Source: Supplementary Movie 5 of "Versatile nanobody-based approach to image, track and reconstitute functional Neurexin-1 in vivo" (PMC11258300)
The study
The authors use a short peptide, the ALFA tag, and a small nanobody that binds it to study the synaptic adhesion protein Neurexin-1 (Nrx-1) in living Drosophila larvae. The nanobody can be made inside cells, fused to the red fluorescent protein mScarlet.

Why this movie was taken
It is the untagged control for movies of ALFA-tagged Nrx-1. A dissected third-instar larva expresses untagged Nrx-1 and cytosolic nanobody-mScarlet under the BG380-Gal4 motor neuron driver. Temperature-sensitive Gal80 limits expression to lower the mScarlet background. The single grey channel is mScarlet; Nrx-1 itself is not labelled. The view is of the ventral nerve cord region and the proximal parts of motor neuron axons. One plane was imaged every 5 s for about 10 min (clock 0 to 595 s); playback 7 frames/s. Scale bar 10 µm. The legend says two-photon, whereas the methods describe a laser scanning confocal for nerve cord imaging. The live tissue may shift or change focus.

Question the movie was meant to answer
How is the mScarlet signal distributed in cell bodies and axons when Nrx-1 has no tag, and how does it behave over time?

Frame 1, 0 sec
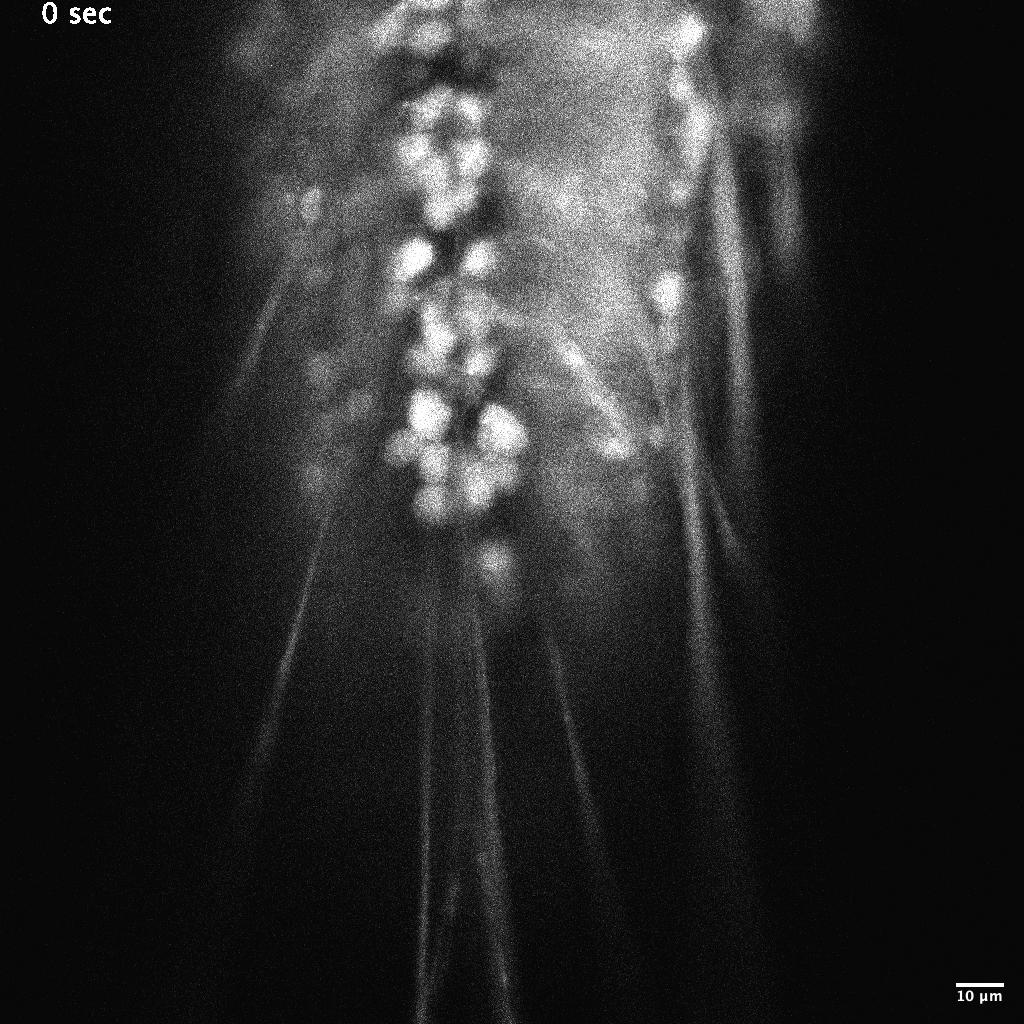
Motor neurons of the larval ventral nerve cord keep their cell bodies in segmentally repeated clusters near the midline, extend dendrites into the neuropil and send axons through segmental nerves to body-wall muscles. Nrx-1, a transmembrane protein, is made in the soma and must be carried in vesicles along axonal microtubules to the terminals. In this larva the same driver makes both untagged Nrx-1, from a transgene, and the nanobody-mScarlet. Without an ALFA tag the probe should have nothing to bind and should behave as a small soluble protein. The movie therefore tests whether the probe alone forms puncta or moves in a way that could be mistaken for Nrx-1 transport.

At the start, the probe fills the paired midline somata broadly, with no clear rim at the plasma membrane and no consistently dark nucleus; at roughly 40 kDa it can probably enter the nucleus by diffusion. Somata differ in brightness, probably through unequal driver activity or Gal80 relief, as well as depth. Fainter, hazy signal lies in the neuropil, crossed by a brighter neurite; its left-right imbalance probably reflects a tilted cord. The axons leaving the cord carry dim, fairly continuous signal, as expected of a cytosolic fill, but it is not free of spots: one tiny bright spot sits in a medial axon bundle far from the cord and another in the anterior midline cluster. One frame cannot show whether either is moving.

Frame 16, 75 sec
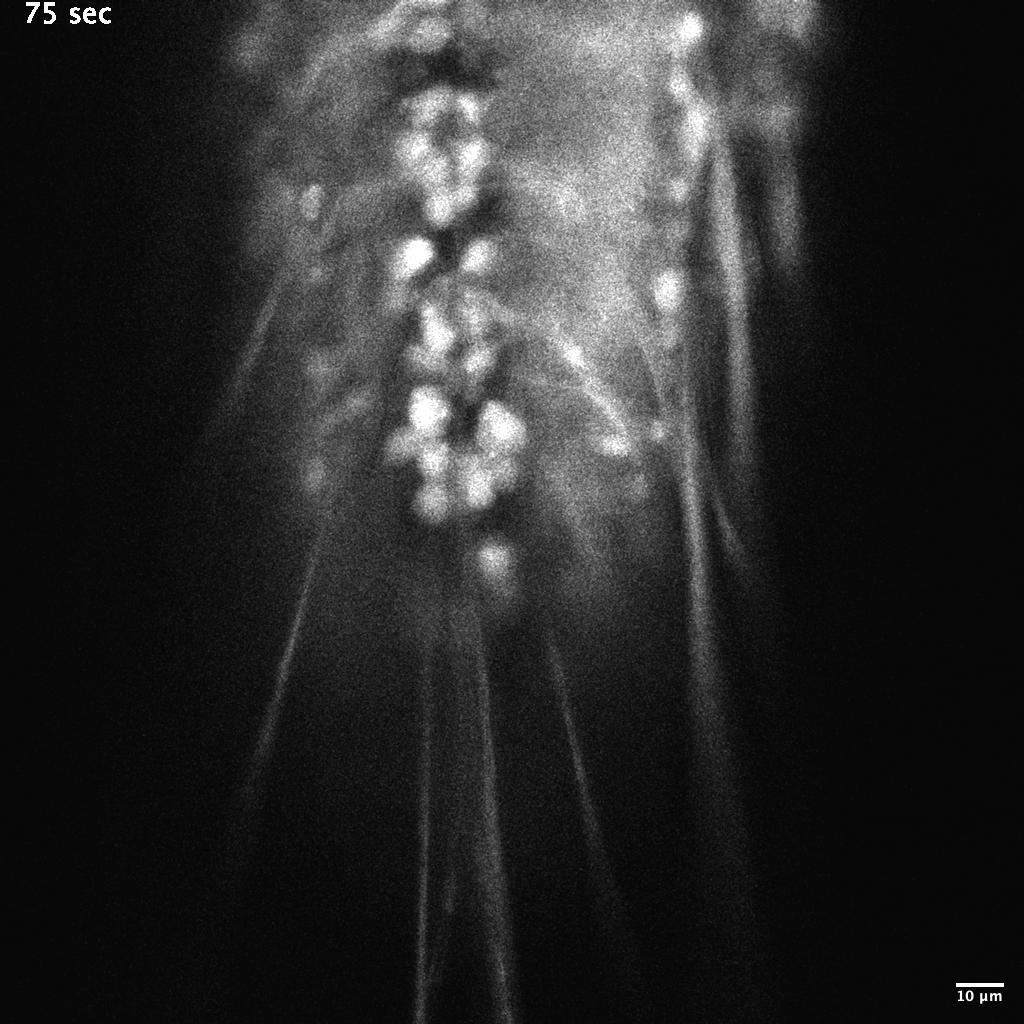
The motor neurons hold their probe distribution essentially steady over these 75 s. The same somata remain bright or dim, and the axons beyond the cord keep dim, mostly smooth signal. The tiny spots in the medial axon bundle and the anterior cluster stay where they were, so neither behaves as running cargo. In the study's movie of ALFA-tagged Nrx-1 in axons, the brightest carrier advances with pauses at about 0.1 µm/s, or around 0.6 µm per exposure, slow enough to follow from frame to frame at this sampling; nothing comparable moves here, although faint carriers could be lost in the noise. Steady signal does not mean the molecules are still: free nanobody-mScarlet probably diffuses continually, but exchange within an even pool leaves no visible trace.

The neurite crossing the neuropil from the midline cluster toward the lateral edge keeps its course and contrast, so it is probably an existing primary neurite or axon heading for a nerve root, with no sign of growth or probe arriving. The isolated posterior soma brightens by roughly 15% and a small rounded profile near the lateral edge sharpens while the brightest somata hold steady, which suggests that the focal depth has begun to drift.

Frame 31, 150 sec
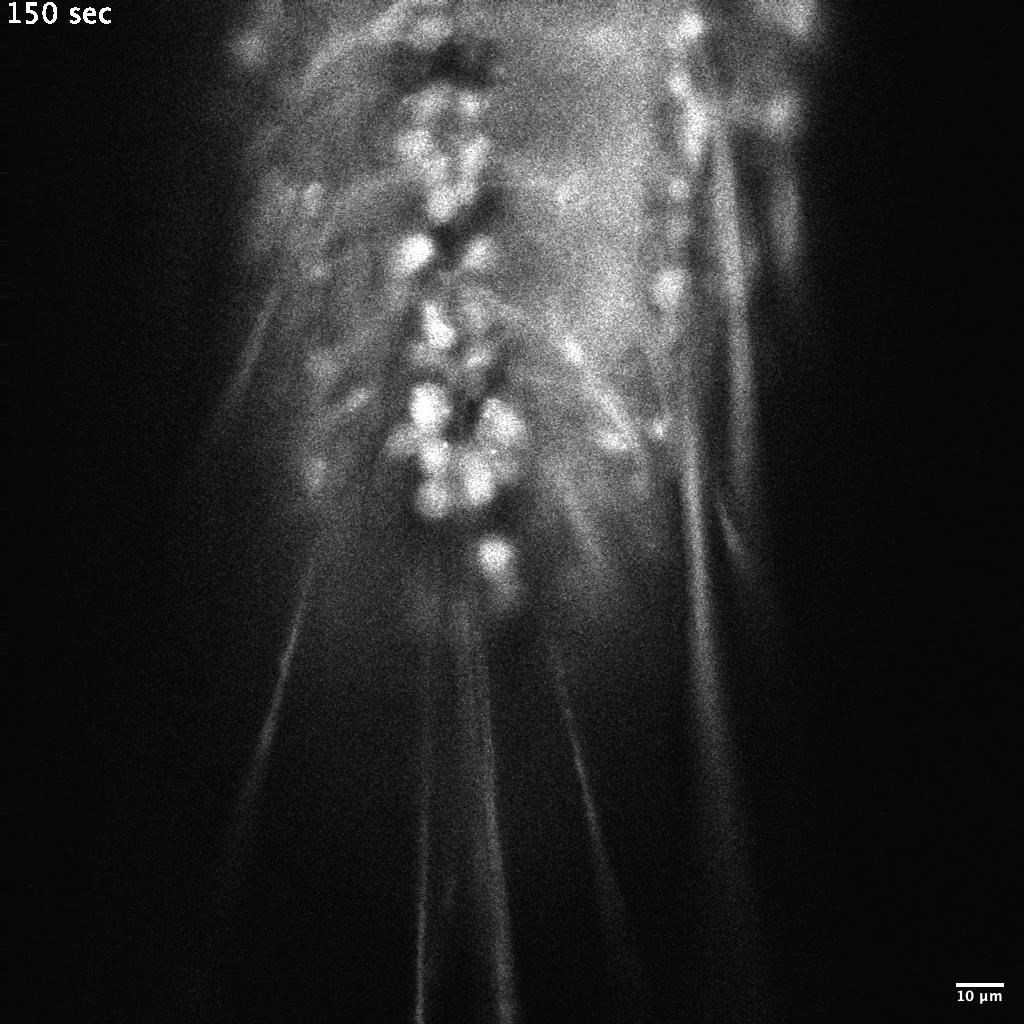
The motor neurons still hold most of the probe as a diffuse pool, and no discrete spot travels along the axons, so there is still no sign of the probe riding transport carriers without the ALFA tag. The main new detail is in the posterior midline cluster, where a few tiny bright specks have become distinct within or between the somata. They are intermittent at first, can be found in most exposures from about 80 s, and stay in the same place relative to the cells. They could be small nanobody-mScarlet aggregates, or probe taken into lysosomes, where mScarlet resists acid and proteases (PMC10085801); without a compartment marker this is a guess. Meanwhile the stationary spots in the medial axon bundle and the anterior cluster, present since the start, fade without leaving their positions. An occasional punctum therefore need not mean Nrx-1.

The specks probably came into view as the cord slowly shifted in depth rather than forming now: anterior somata soften, the isolated posterior soma brightens and sharpens, and one medial nerve fades near the cord while its distal stretch remains. These changes therefore do not indicate probe moving between compartments.

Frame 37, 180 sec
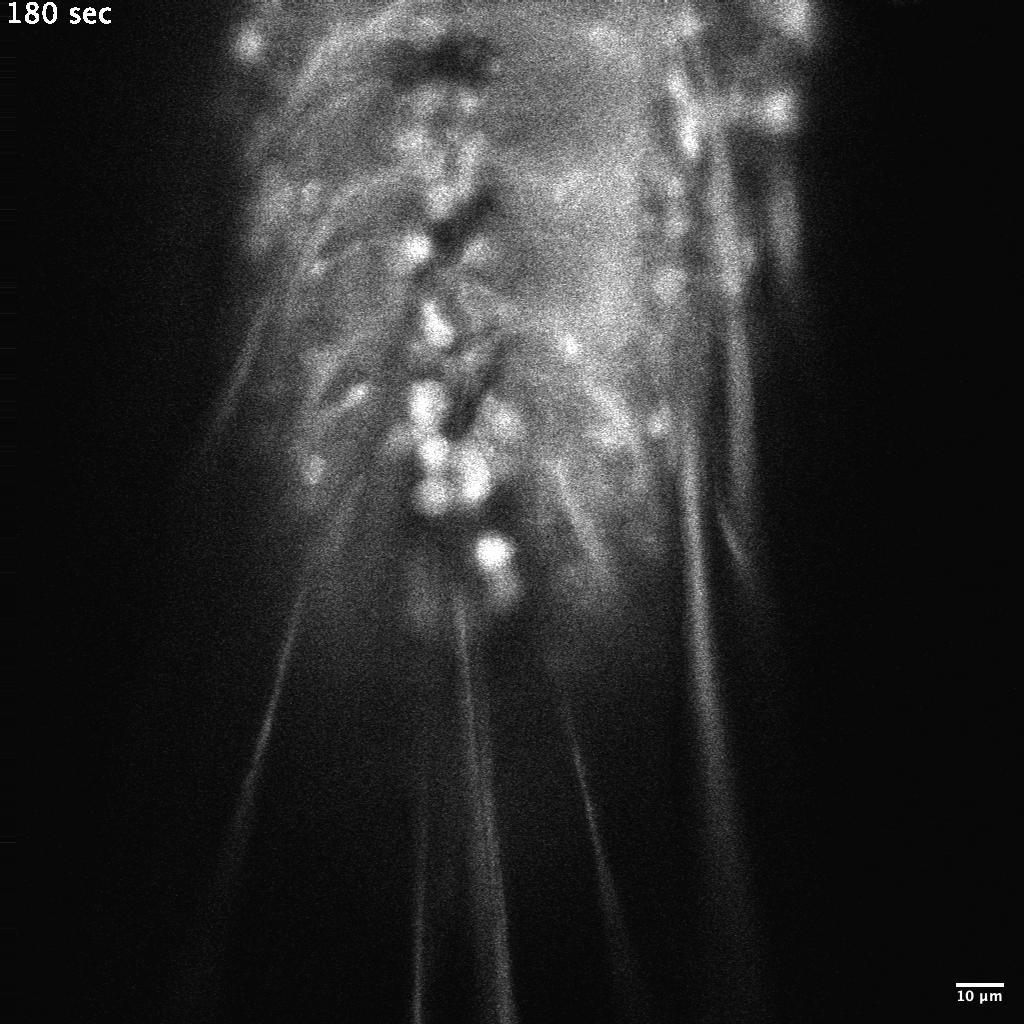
The motor neurons appear to keep their probe where it was, while the optical plane moves through the living cord to a different set of cells and neurites. In these 30 s anterior somata and the right side of the posterior cluster dim, the isolated posterior soma gains brightness, and several fine processes in the left neuropil roughly double in contrast. Bleaching should dim all of them together, and neighbouring neurons are unlikely to empty their cytosol in step within 30 s, so a depth change or tilt fits best.

The neurite crossing the right neuropil loses the stretch just posterolateral to its brightest point, leaving a spot in the original place, while a more lateral, curved stretch stays visible or strengthens. That spot is probably a thicker or still-focused stretch rather than a carrier. The tiny posterior specks also become hard to see without travelling away, which supports their being confined to one depth. One medial nerve becomes clearer at its exit from the cord, yet its axons still show no trackable puncta.

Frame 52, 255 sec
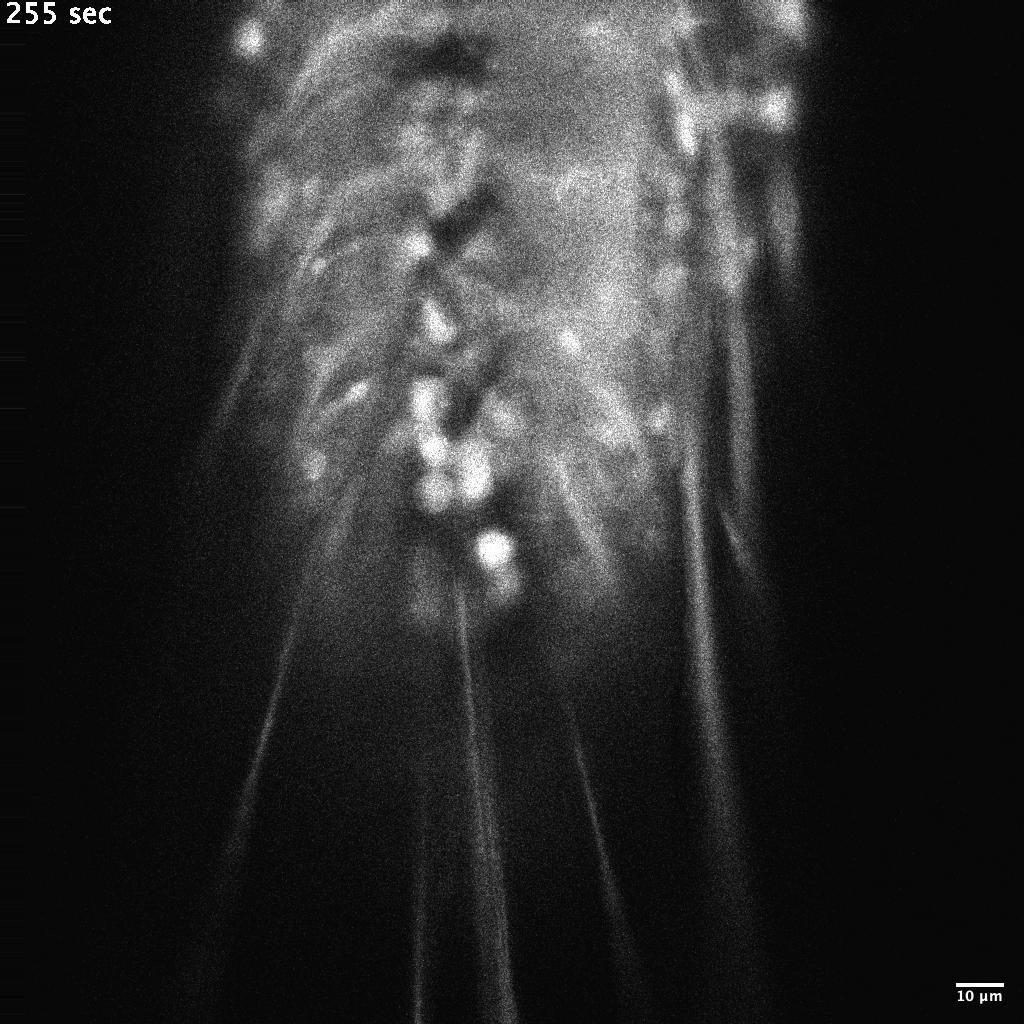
The motor neurons keep the probe as a nearly unchanged diffuse pool over these 75 s. The depth shift tails off by about 225 s, and after that the scene is almost constant. The posterior somata remain filled throughout, with no new rim or depleted nucleus, and no spot travels along the axons. Most somata hold their brightness to within about 10%, so bleaching and net export of probe must be small on this timescale.

The bright spot left in the right neuropil is a useful test. It persists and shifts only about 1 µm forward, together with the nearby somata, so the tissue moved and the spot did not. A motor-driven carrier would probably have run or paused independently of its surroundings, which strengthens the reading of a thicker or in-focus neurite stretch.

On the left, the short, bright lateral process and the curved process beside it gain contrast in the first 45 s and then hold level. They are probably existing neurites settling into focus, since no tip is seen advancing.

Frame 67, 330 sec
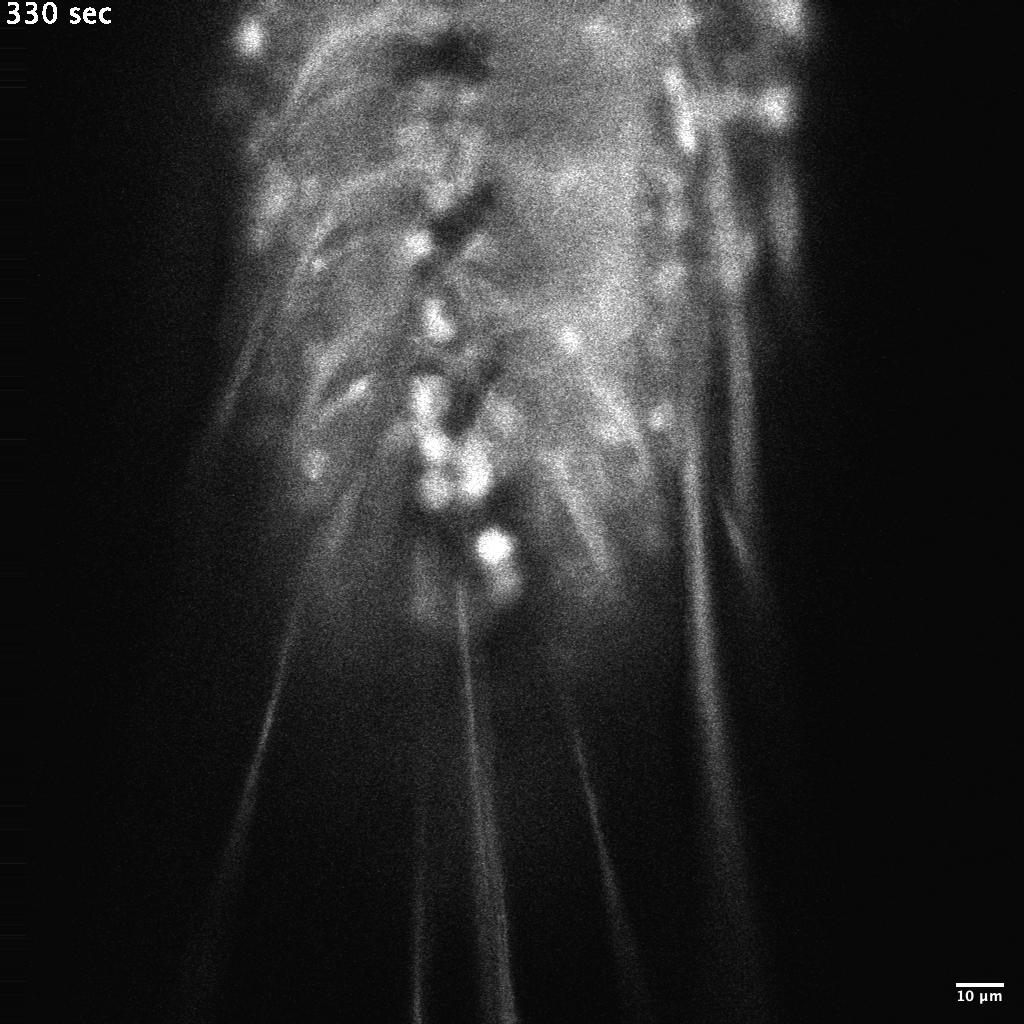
The motor neurons change little for another 75 s: the posterior somata stay filled at similar relative brightness, the right neuropil spot stays beside the same structures, and the neurites hold their contrast. The right-hand neurite does not refill or regrow; the gap next to the spot remains as faint as before, and the more lateral curved stretch, visible since the depth shift, is steady. This is what a settled focal plane through unchanged neurons should look like.

The axons now offer a better test of transport, because several bundles show slightly brighter stretches that can be followed. Within each bundle they keep their spacing and creep toward the cord together, by roughly 0.4 to 1 µm in 75 s, or about 0.01 µm/s. Retrograde carriers would probably move faster, pause independently and pass one another, so this shared creep is more likely slow relaxation of the dissected nerves, and the bright stretches are probably thicker or better-focused lengths of axon. No punctum moves relative to them, although carriers too dim for this noise level would be missed.

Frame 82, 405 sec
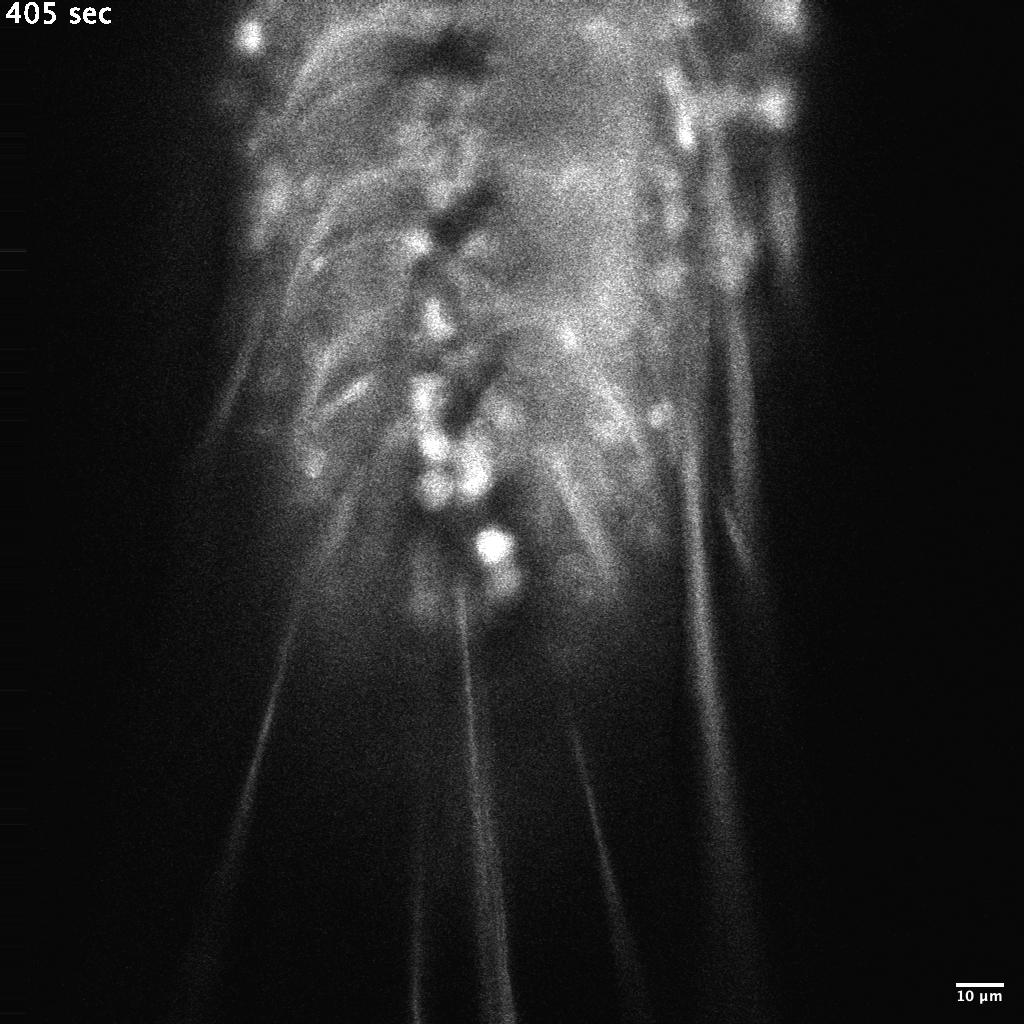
The motor neurons still keep the probe as a diffuse, stationary pool. The posterior somata remain filled with much the same relative brightness, and within the segmental nerves the faint brighter stretches keep their slow shared creep toward the cord, with no spot moving independently outward or back. After nearly seven minutes without visible directed traffic, the untagged control continues to suggest that the nanobody-mScarlet does not join moving carriers on its own.

The neuropil is steady too. The right-hand spot, the lateral curved stretch and the left processes keep their positions and contrast, as expected of probe-filled neurites that are neither growing nor exchanging a visible amount of probe. Two small points at the edges of the cord, one posterolateral on the right and one anterolateral on the left, are gradually becoming visible in place; they are still faint and do not move relative to the nearby tissue.

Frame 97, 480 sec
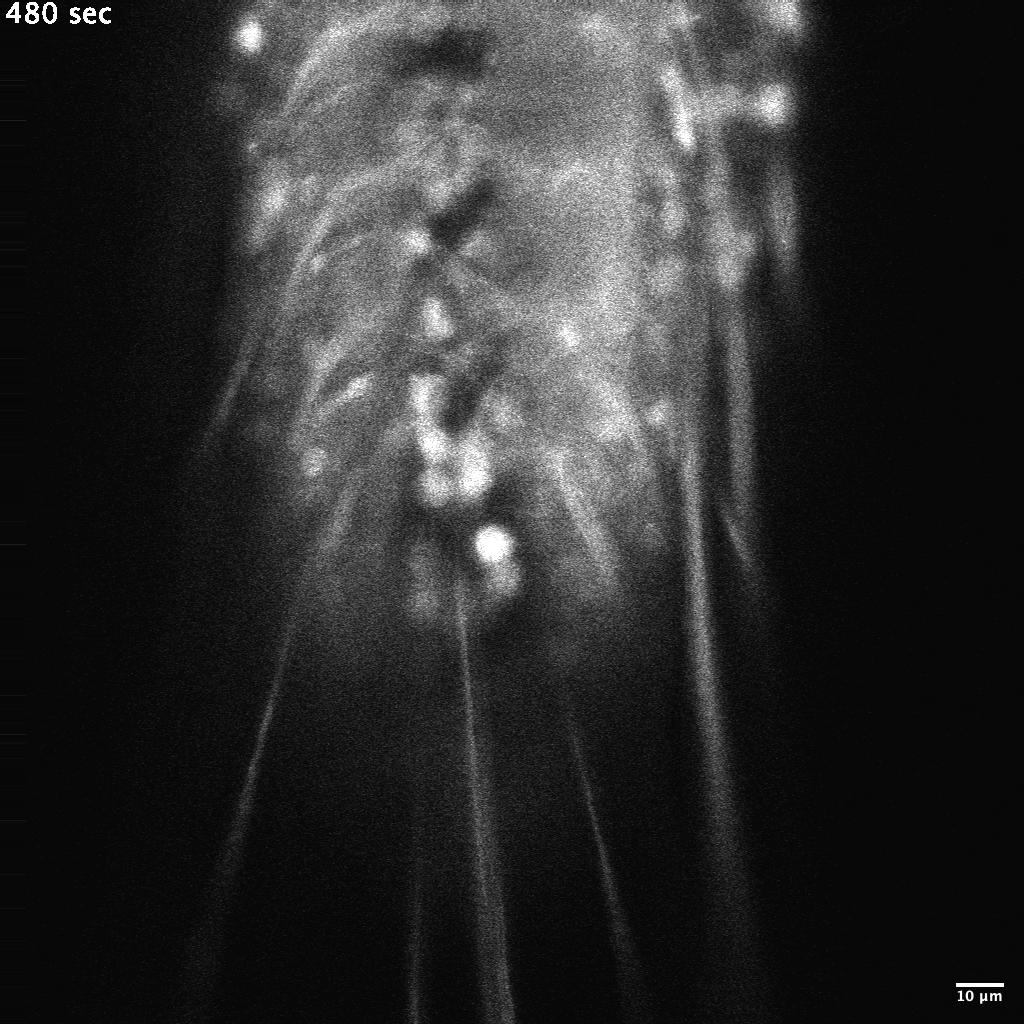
The motor neurons keep the probe as a diffuse, stationary pool through eight minutes. The posterior somata remain filled with similar relative brightness, with no new rim or depleted nucleus, although the isolated posterior soma is now so bright that fine structure inside it would be hidden. No punctum moves outward or back along the axons apart from their common creep, and the neuropil neurites and the right-hand spot are unchanged.

The new event is at the edges of the cord. The two faint points, one within a rounded profile by the right posterolateral edge and one near the left anterolateral edge, sharpen into compact specks, the left one most strongly. Each brightens gradually while staying fixed to the surrounding tissue, so neither arrived as travelling cargo. Like the posterior midline specks seen earlier, they could be probe aggregates or mScarlet held in lysosomes, coming into focus as the cord drifts; slow accumulation of probe cannot be excluded.

